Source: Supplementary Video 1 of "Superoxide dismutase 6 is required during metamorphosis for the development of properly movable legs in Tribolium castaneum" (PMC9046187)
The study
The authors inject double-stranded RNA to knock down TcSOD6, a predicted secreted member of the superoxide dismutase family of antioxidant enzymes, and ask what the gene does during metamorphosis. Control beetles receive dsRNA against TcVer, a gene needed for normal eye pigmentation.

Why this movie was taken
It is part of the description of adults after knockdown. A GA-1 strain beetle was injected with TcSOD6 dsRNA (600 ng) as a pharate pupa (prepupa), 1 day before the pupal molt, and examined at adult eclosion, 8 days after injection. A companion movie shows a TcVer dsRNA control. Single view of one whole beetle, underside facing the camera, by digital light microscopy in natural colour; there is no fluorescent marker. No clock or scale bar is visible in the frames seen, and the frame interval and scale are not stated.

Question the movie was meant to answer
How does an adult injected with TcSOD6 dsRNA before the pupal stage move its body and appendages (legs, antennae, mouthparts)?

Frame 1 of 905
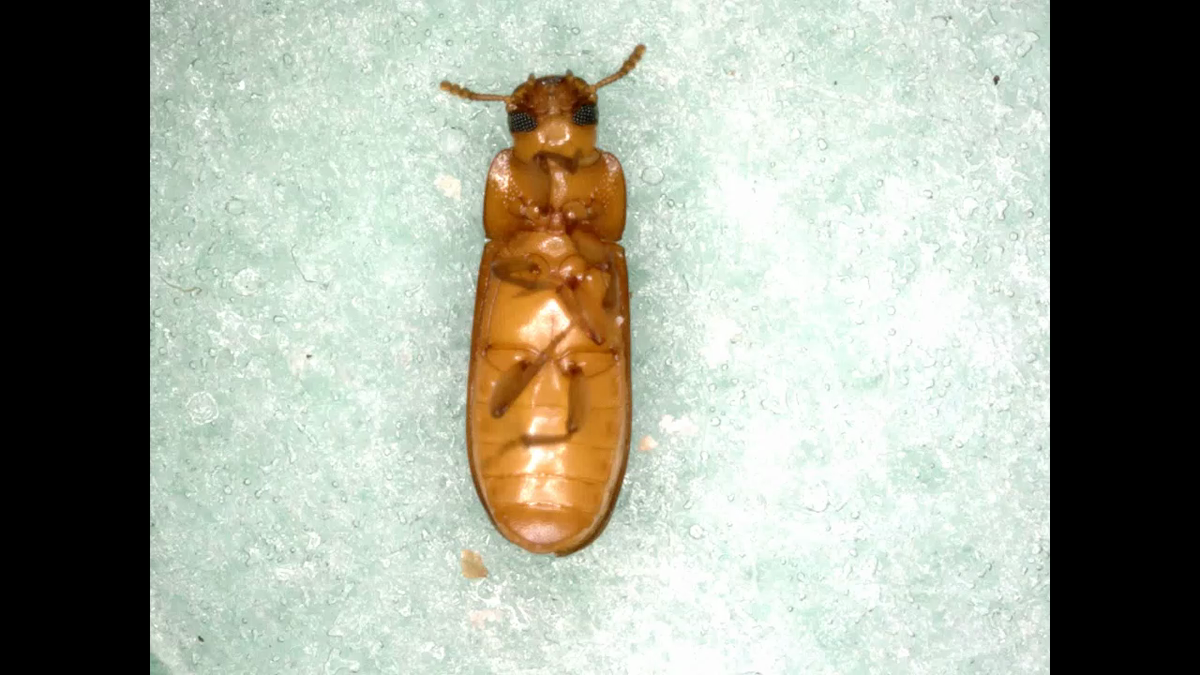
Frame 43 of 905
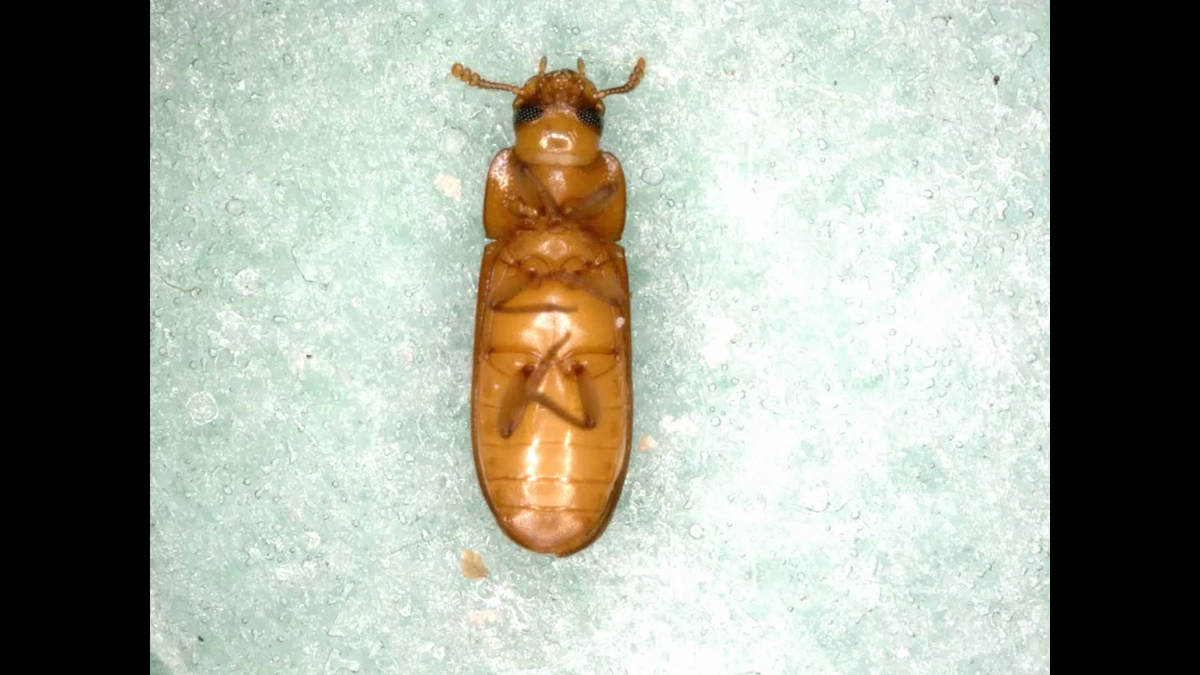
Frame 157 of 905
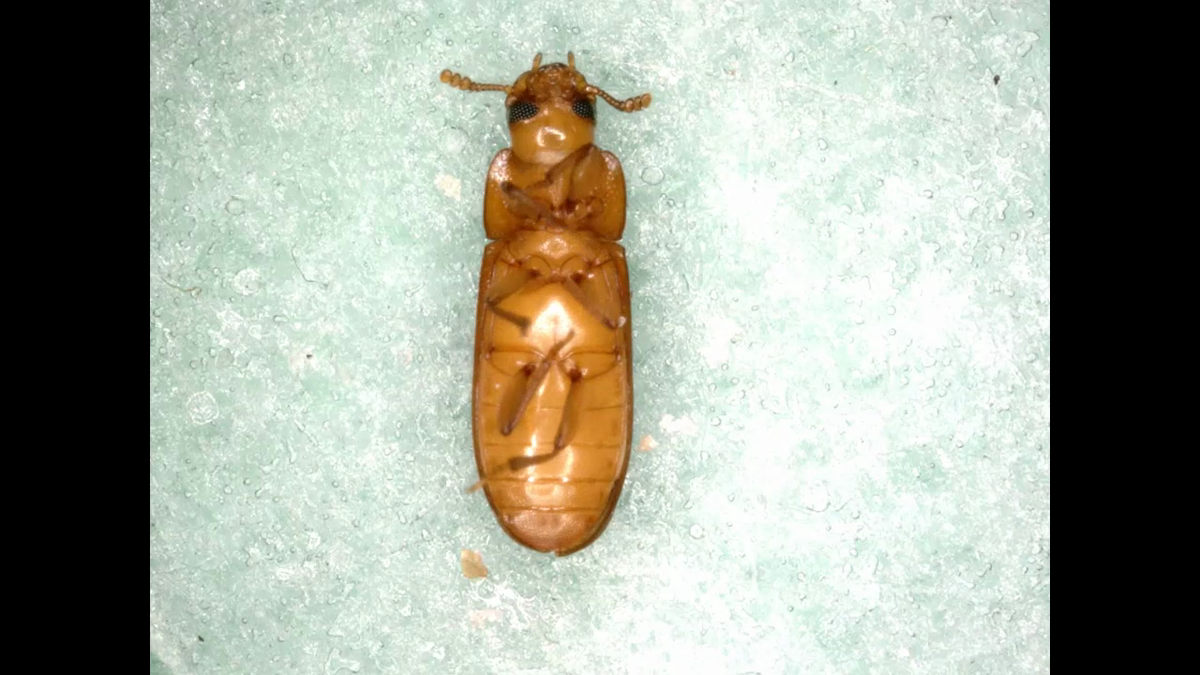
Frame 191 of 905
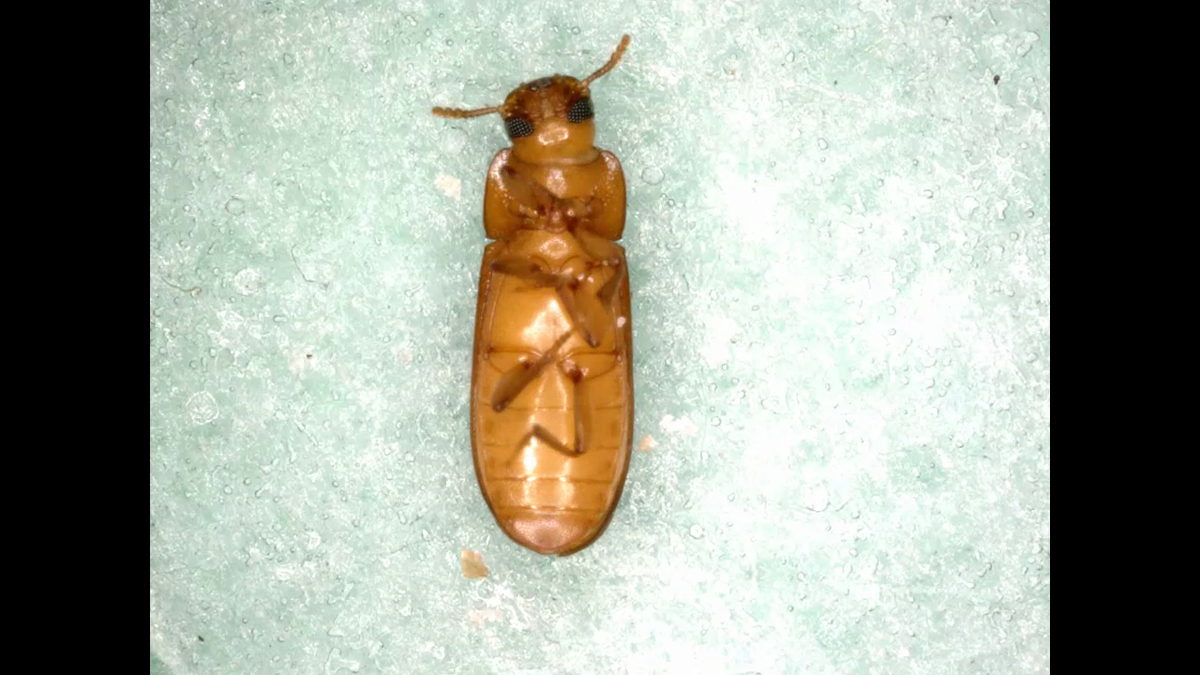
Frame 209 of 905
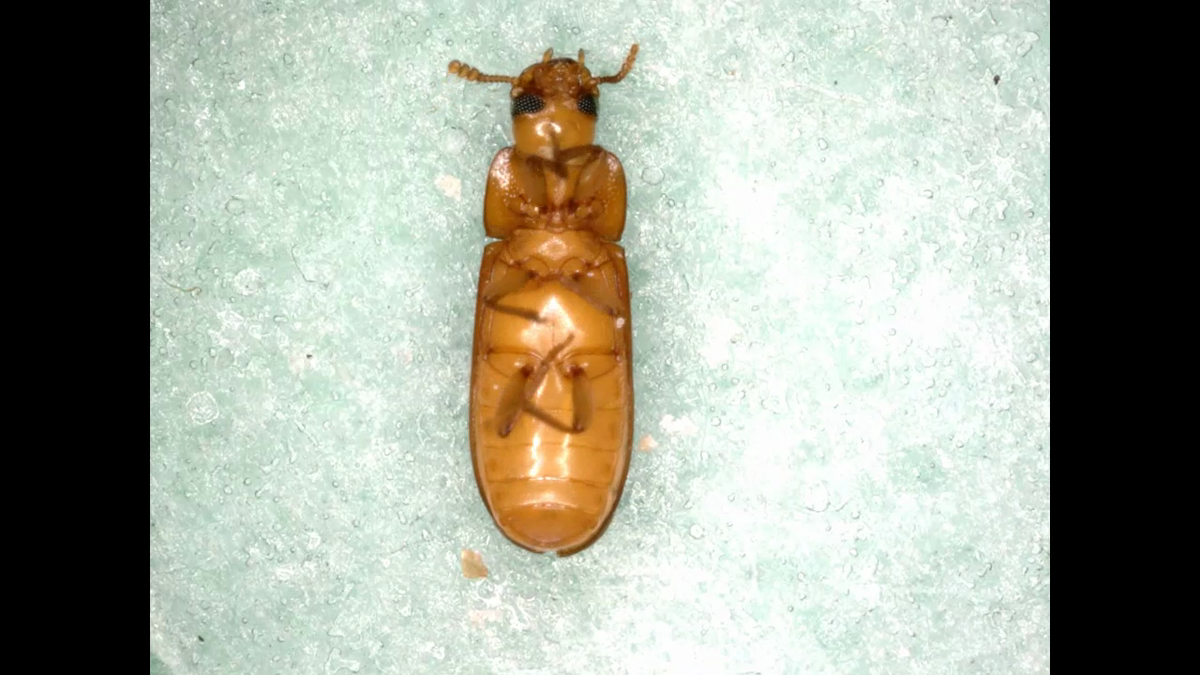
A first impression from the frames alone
One knee never opens although its hip keeps swinging. Seen: in every sheet frame the right hind tibia lies folded along its femur with the foot across the midline, while the whole folded leg changes angle (frame 26 against 52, 129, 463 and 859). The opposite knee opens and closes freely. Known: dsRNA acts throughout the body in this beetle, so a uniform effect would be the simplest expectation. Inference: the fault is local to one joint, such as a fused or poorly sculpted articulation, a detached extensor tendon, injury, or tonic flexor holding. If TcSOD6 loss is the cause, joints may fail one by one near a threshold. General limb restriction may be what the authors sought; the hip-knee dissociation within one leg is the less expected part.

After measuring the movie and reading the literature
Two knees stay folded on opposite sides
In the one filmed beetle that developed with little TcSOD6, the knees of the right hind leg and the left middle leg were never seen to open, although both legs still swung at the hip and the partner knee of each pair opened and closed.

What cannot be tested comes first. A movie cannot tell a knee that is stuck from a knee that is not driven, and only one beetle injected with TcSOD6 dsRNA before the pupal stage was filmed. The cause, and whether other beetles share the pattern, are therefore open.

What is seen is clear. In 453 of 453 decoded frames the right hind tibia lies along its femur. In seven hand-measured frames the knee angle is 10-15 degrees while the femur turns. In frames 777-781 and 865-869 the leg is foreshortened and crossed by its partner; it still looks folded when enlarged, but a small opening towards the camera is not excluded. The left hind knee, measured in the same way, ranges from 25 to 98 degrees.

The first reader saw one locked knee. There are two: the left middle knee was not seen to open wherever it was visible, at 16-19 degrees in four frames, though that leg swings through about 70 degrees. The right middle knee opens. So 2 of 4 middle and hind knees are folded, on opposite sides. The hips are not spared: no limb passes the body edge in the hind zone in 151 sampled frames, against 30-89% of frames in the other movies. The contrast within each leg is therefore one of degree.

All three comparison beetles open these knees. One of them received the same dsRNA after eclosion, which fits a developmental origin, again in a single animal.

I favour lost knee extension from faulty motor wiring, at a little under even odds. The paper's coxal nerve images, including both supplementary replicates, its lower sidestep transcript and its normal-looking tendons agree with this. They come from other animals and mostly another leg segment, and a coxal nerve fault would not by itself single out the knee. A fixed joint, tonic flexion, a retained teneral posture in this paler beetle, and injury all remain.

The paper already reports abnormal middle and hind legs in 12 of 12 beetles, scored by leg pair. What is left as new is the joint and side: an uneven, diagonal pattern in one beetle. It refines a published phenotype and does not overturn it. Scoring each knee by side in the existing series would show quickly whether it is general.

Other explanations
1. Mechanically fixed joint, such as fused or misshapen cuticle (about 20%). For: near-constant knee angle over several hip positions. Against: Fig. 5d shows no tendon difference, but in one leg of unknown mobility. Not separable here.
2. Tonic flexion or a retained pupal or teneral posture (about 20%). For: full folding occurs in the control (Video 2, frames 11 and 151), and the Video 1 beetle is paler than the Video 2 control, so the two may differ in age. Against: the partner knees of the same beetle move.
3. Injury (about 10%). Against: two legs on opposite sides. Not excluded with one animal.
4. Behaviour or short recording (about 4%). Against: the other legs move throughout, and the three comparison beetles open these knees in equally long movies.
5. Projection artefact (about 1%). Against: partner knees are seen opening in the same view.
Joints failing one by one near a threshold is compatible with 2 of 4 knees, but one animal at one dose cannot test it.

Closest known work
Nearest: PMC9046187 (source; opened). Same phenotype group, same movie. Left as new: which knees, on which side, and that 2 of 4 stay folded while 2 move, in one beetle.
PMC8209334 (Drosophila sidestep; passages read): leg motor misinnervation and locomotion defects; a plausible pathway because a sidestep transcript is lower after TcSOD6 knockdown. Differs: fly; no folded-locked knee in the passages read.
PMC7595701 (Drosophila SOD1; passages read): hind-leg dragging and shrinking tibia-levator motor-neuron arbor. Differs: patterning normal at eclosion and decline with adult age.
PMC4937408 (Tribolium SOD2; passages read): slow walking, low ATP; not joint-specific.
Three searches for insect or Tribolium knee locking or stiff joints returned no such case.

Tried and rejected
One-joint reading: rejected, a second knee is folded. Clean hip-knee dissociation: narrowed, since the hips are also restricted. Crops of a check as proof: replaced by a check. Automated knee angle: not attempted reliably because legs overlap the body. Active tarsus movement in the locked hind leg: the bend varies, but body contact or foreshortening could do this. An opening confined to one undecoded frame would be missed.

